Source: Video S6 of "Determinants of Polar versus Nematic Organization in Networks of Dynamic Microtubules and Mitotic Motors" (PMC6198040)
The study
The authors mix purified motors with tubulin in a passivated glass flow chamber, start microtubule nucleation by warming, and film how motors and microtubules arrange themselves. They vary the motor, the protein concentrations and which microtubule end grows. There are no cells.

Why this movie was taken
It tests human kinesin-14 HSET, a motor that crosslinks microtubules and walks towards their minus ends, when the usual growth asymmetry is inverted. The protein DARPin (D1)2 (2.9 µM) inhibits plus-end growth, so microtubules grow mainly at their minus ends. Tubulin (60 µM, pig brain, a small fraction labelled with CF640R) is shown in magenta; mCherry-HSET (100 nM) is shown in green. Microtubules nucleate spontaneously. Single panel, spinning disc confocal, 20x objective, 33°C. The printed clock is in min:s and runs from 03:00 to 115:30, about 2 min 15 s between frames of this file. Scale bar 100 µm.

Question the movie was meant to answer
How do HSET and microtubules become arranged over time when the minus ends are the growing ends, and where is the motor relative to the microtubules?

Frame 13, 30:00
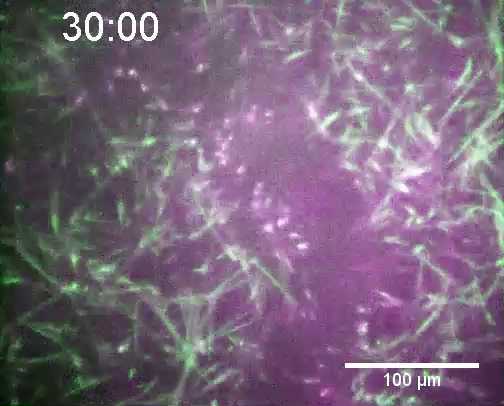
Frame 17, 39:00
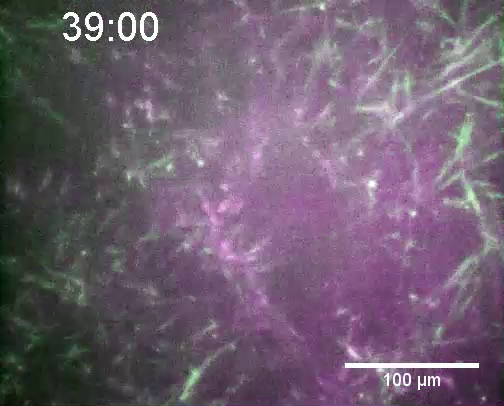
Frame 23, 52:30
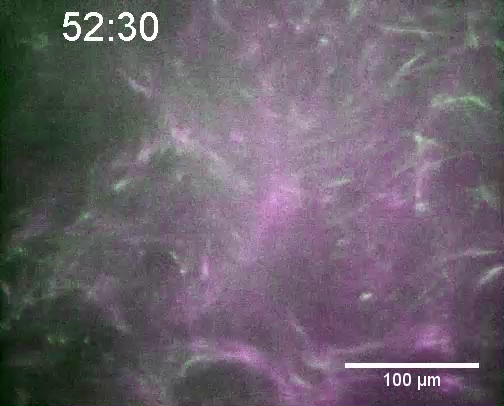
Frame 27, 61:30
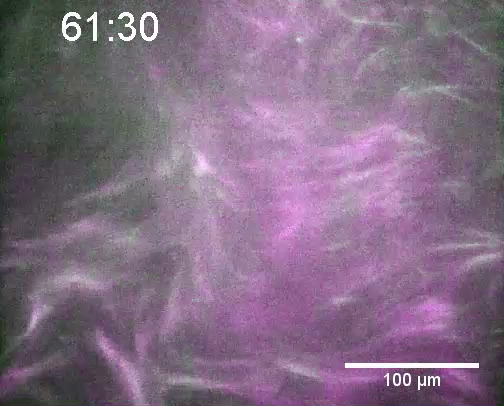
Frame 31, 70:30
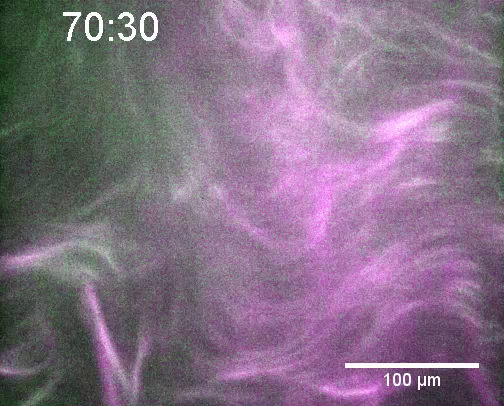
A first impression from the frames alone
Bundles align along the direction of the inward motion, not across it. Seen: a compact bright spot moves left at roughly 2-3 µm/min to 43:30 and nearly stops by about 50:15 (my rough reading). The two-node chain on its outer side keeps closing on it at about 3 µm/min. This region then fills with near-horizontal streaks, and the chain, which lay across the motion, disappears. Known: passive squeezing of rods along one axis tends to turn them perpendicular to that axis. Inference: compaction alone does not predict this order. Growth along the pre-existing direction, HSET-driven extension, or a flow component missing from this plane may set the alignment. This would add a mechanism to the contraction-then-alignment sequence in the notes.

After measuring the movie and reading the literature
Streaks form along a region's squeezing direction
In one region of one cell-free movie of motors and microtubules, streaks appeared within about 15 to 25 degrees of the direction in which that region was shrinking, and one bright clump drew out into such a streak, but most other clumps did not clearly do so and the match to the squeezing direction did not hold across the field.

What counts against the claim comes first. Bundles do not generally align with the direction of squeezing: over 45 tiles there is no association with the compression axis, and on the right side none specific to position with the flow. Of seven tracked nodes, two lengthened at least 1.8-fold, and only one did so along a clearly compressing direction. The needed depth test, a z-stack, cannot be run, and there is one movie of this condition.

Within those limits the reader's sequence is real in the right-centre region. A bright motor-rich spot moves left and halts by about 48-50 min, while a chain of nodes behind it keeps coming at 2.6-3.0 µm/min. The region shortens horizontally to 0.70 of its length and widens 1.15-fold, yet its orientation turns from 64 deg to about 14-20 deg. Rods carried passively by that deformation should have ended near 72 deg. So compaction alone does not explain the order seen in this window, as the reader argued. In two windows lower down, the same tilt lies 56 and 78 deg from the compression axis, so something other than local squeezing chooses the direction.

One node gives the most detail. After it halts, its motor signal spreads from 6 to 12 µm by frame 23 and to 23 µm by frame 25. Faded copies planted in the same frames rarely or never match this from frame 22 on, in either channel. The strain along it is about zero, so it was not pulled out by its surroundings, nor was it clearly squeezed along its own length. Its rate, 15-26 nm/s, is of the order of the paper's minus-end growth and HSET gliding speeds. Its motor signal is roughly conserved to frame 23, but its tubulin signal is not, and the plane brightens at this time. A streak rising into focus at the same place remains possible. Sliding, growth and entry from another depth are all untested as causes.

The paper reports the end state, extensile bundles, and Fig. 6F jumps from 09:45 to 58:30, skipping this transition. The nearest work opened reports nematic order rising during contraction and asters elongating with kinesin-4. Kinesin-14 bundles are known to lengthen and narrow, and compression by flow aligns actin the opposite way. What is left is the geometry in one region and one clear node: a modest new case of known extensile behaviour.

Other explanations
1. Aligned material enters focus from another depth, about 35%. For: the plane brightens (tubulin mean 106->133, frames 23-28), sharpness falls, related KIF11 networks are three-dimensional (fig. S2C), node signal rises after frame 23. Against: the tracked node changes in place and the fading-node sham fails to match it. The sham does not exclude a separate streak rising at the same spot. The deciding test, a z-stack, cannot be run on this file.
2. Shear aligns material, about 10%. For: shear of -0.02 to -0.04 /min at the node, frames 20-22, extension axis up-right. Against: about 1.2-fold stretch expected in three frames (inference); strain along the streak near zero over frames 19-24.
3. Passive compression turning rods across the axis, under 3% for this early alignment. A near-vertical band dominates from about 84 min; not tested.
4. Drift, codec or display artefact, under 3%: one node stops while others move.

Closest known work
Nearest: PMC9835929 (opened in passages): kinesin-4 and microtubules gain nematic order while contracting, and asters elongate into worm-like structures at constant volume. Same: order during contraction, compact bodies elongating. Differs: tip-accumulating motor, other end states; no director-versus-strain comparison in the passages read. Left as new: only the measured geometry in one HSET region, and one clear node.
PMC6198040 (source, opened in passages): same movie, end state only.
PMC11268426 (opened in passages): kinesin-14 bundles lengthen and narrow; stabilised microtubules, 4.5-8.8 nm/s.
PMC5117871 (opened in passages): flow compression aligns actin across the flow, the opposite outcome.
PMC9388136 (opened in passages): HSET alone contracts docetaxel networks; with KIF11 extensile bundles.
Seen only as search openings: PMC9958361, PMC7082124, PMC7846802, PMC6037785, PMC12685303.

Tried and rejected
Bundles follow the local compression axis in general: rejected. Bundles follow local velocity: whole-field association only, none specific on the right side. Passive affine rotation in the streak window: rejected. My first claim that nodes lengthen against compression: narrowed after a check (1 of 7; the clearest node sits at zero strain along its streak). My first figure of median 5.5->15.7 µm for 7 nodes came from a peak-relative threshold that can annex neighbouring bundles; the profile test in a check is less favourable. My first sham used only frame 24 and an 18 µm cut, above the observed 17.4; replaced by the frame-matched sham. A timed switch of node shape: not supported, since early windows also lengthen. Node direction relative to motion varies by window (cos2 0.83, -0.13, -0.30, 0.15, 0.33, 0.87, 0.33). First script failed on import.

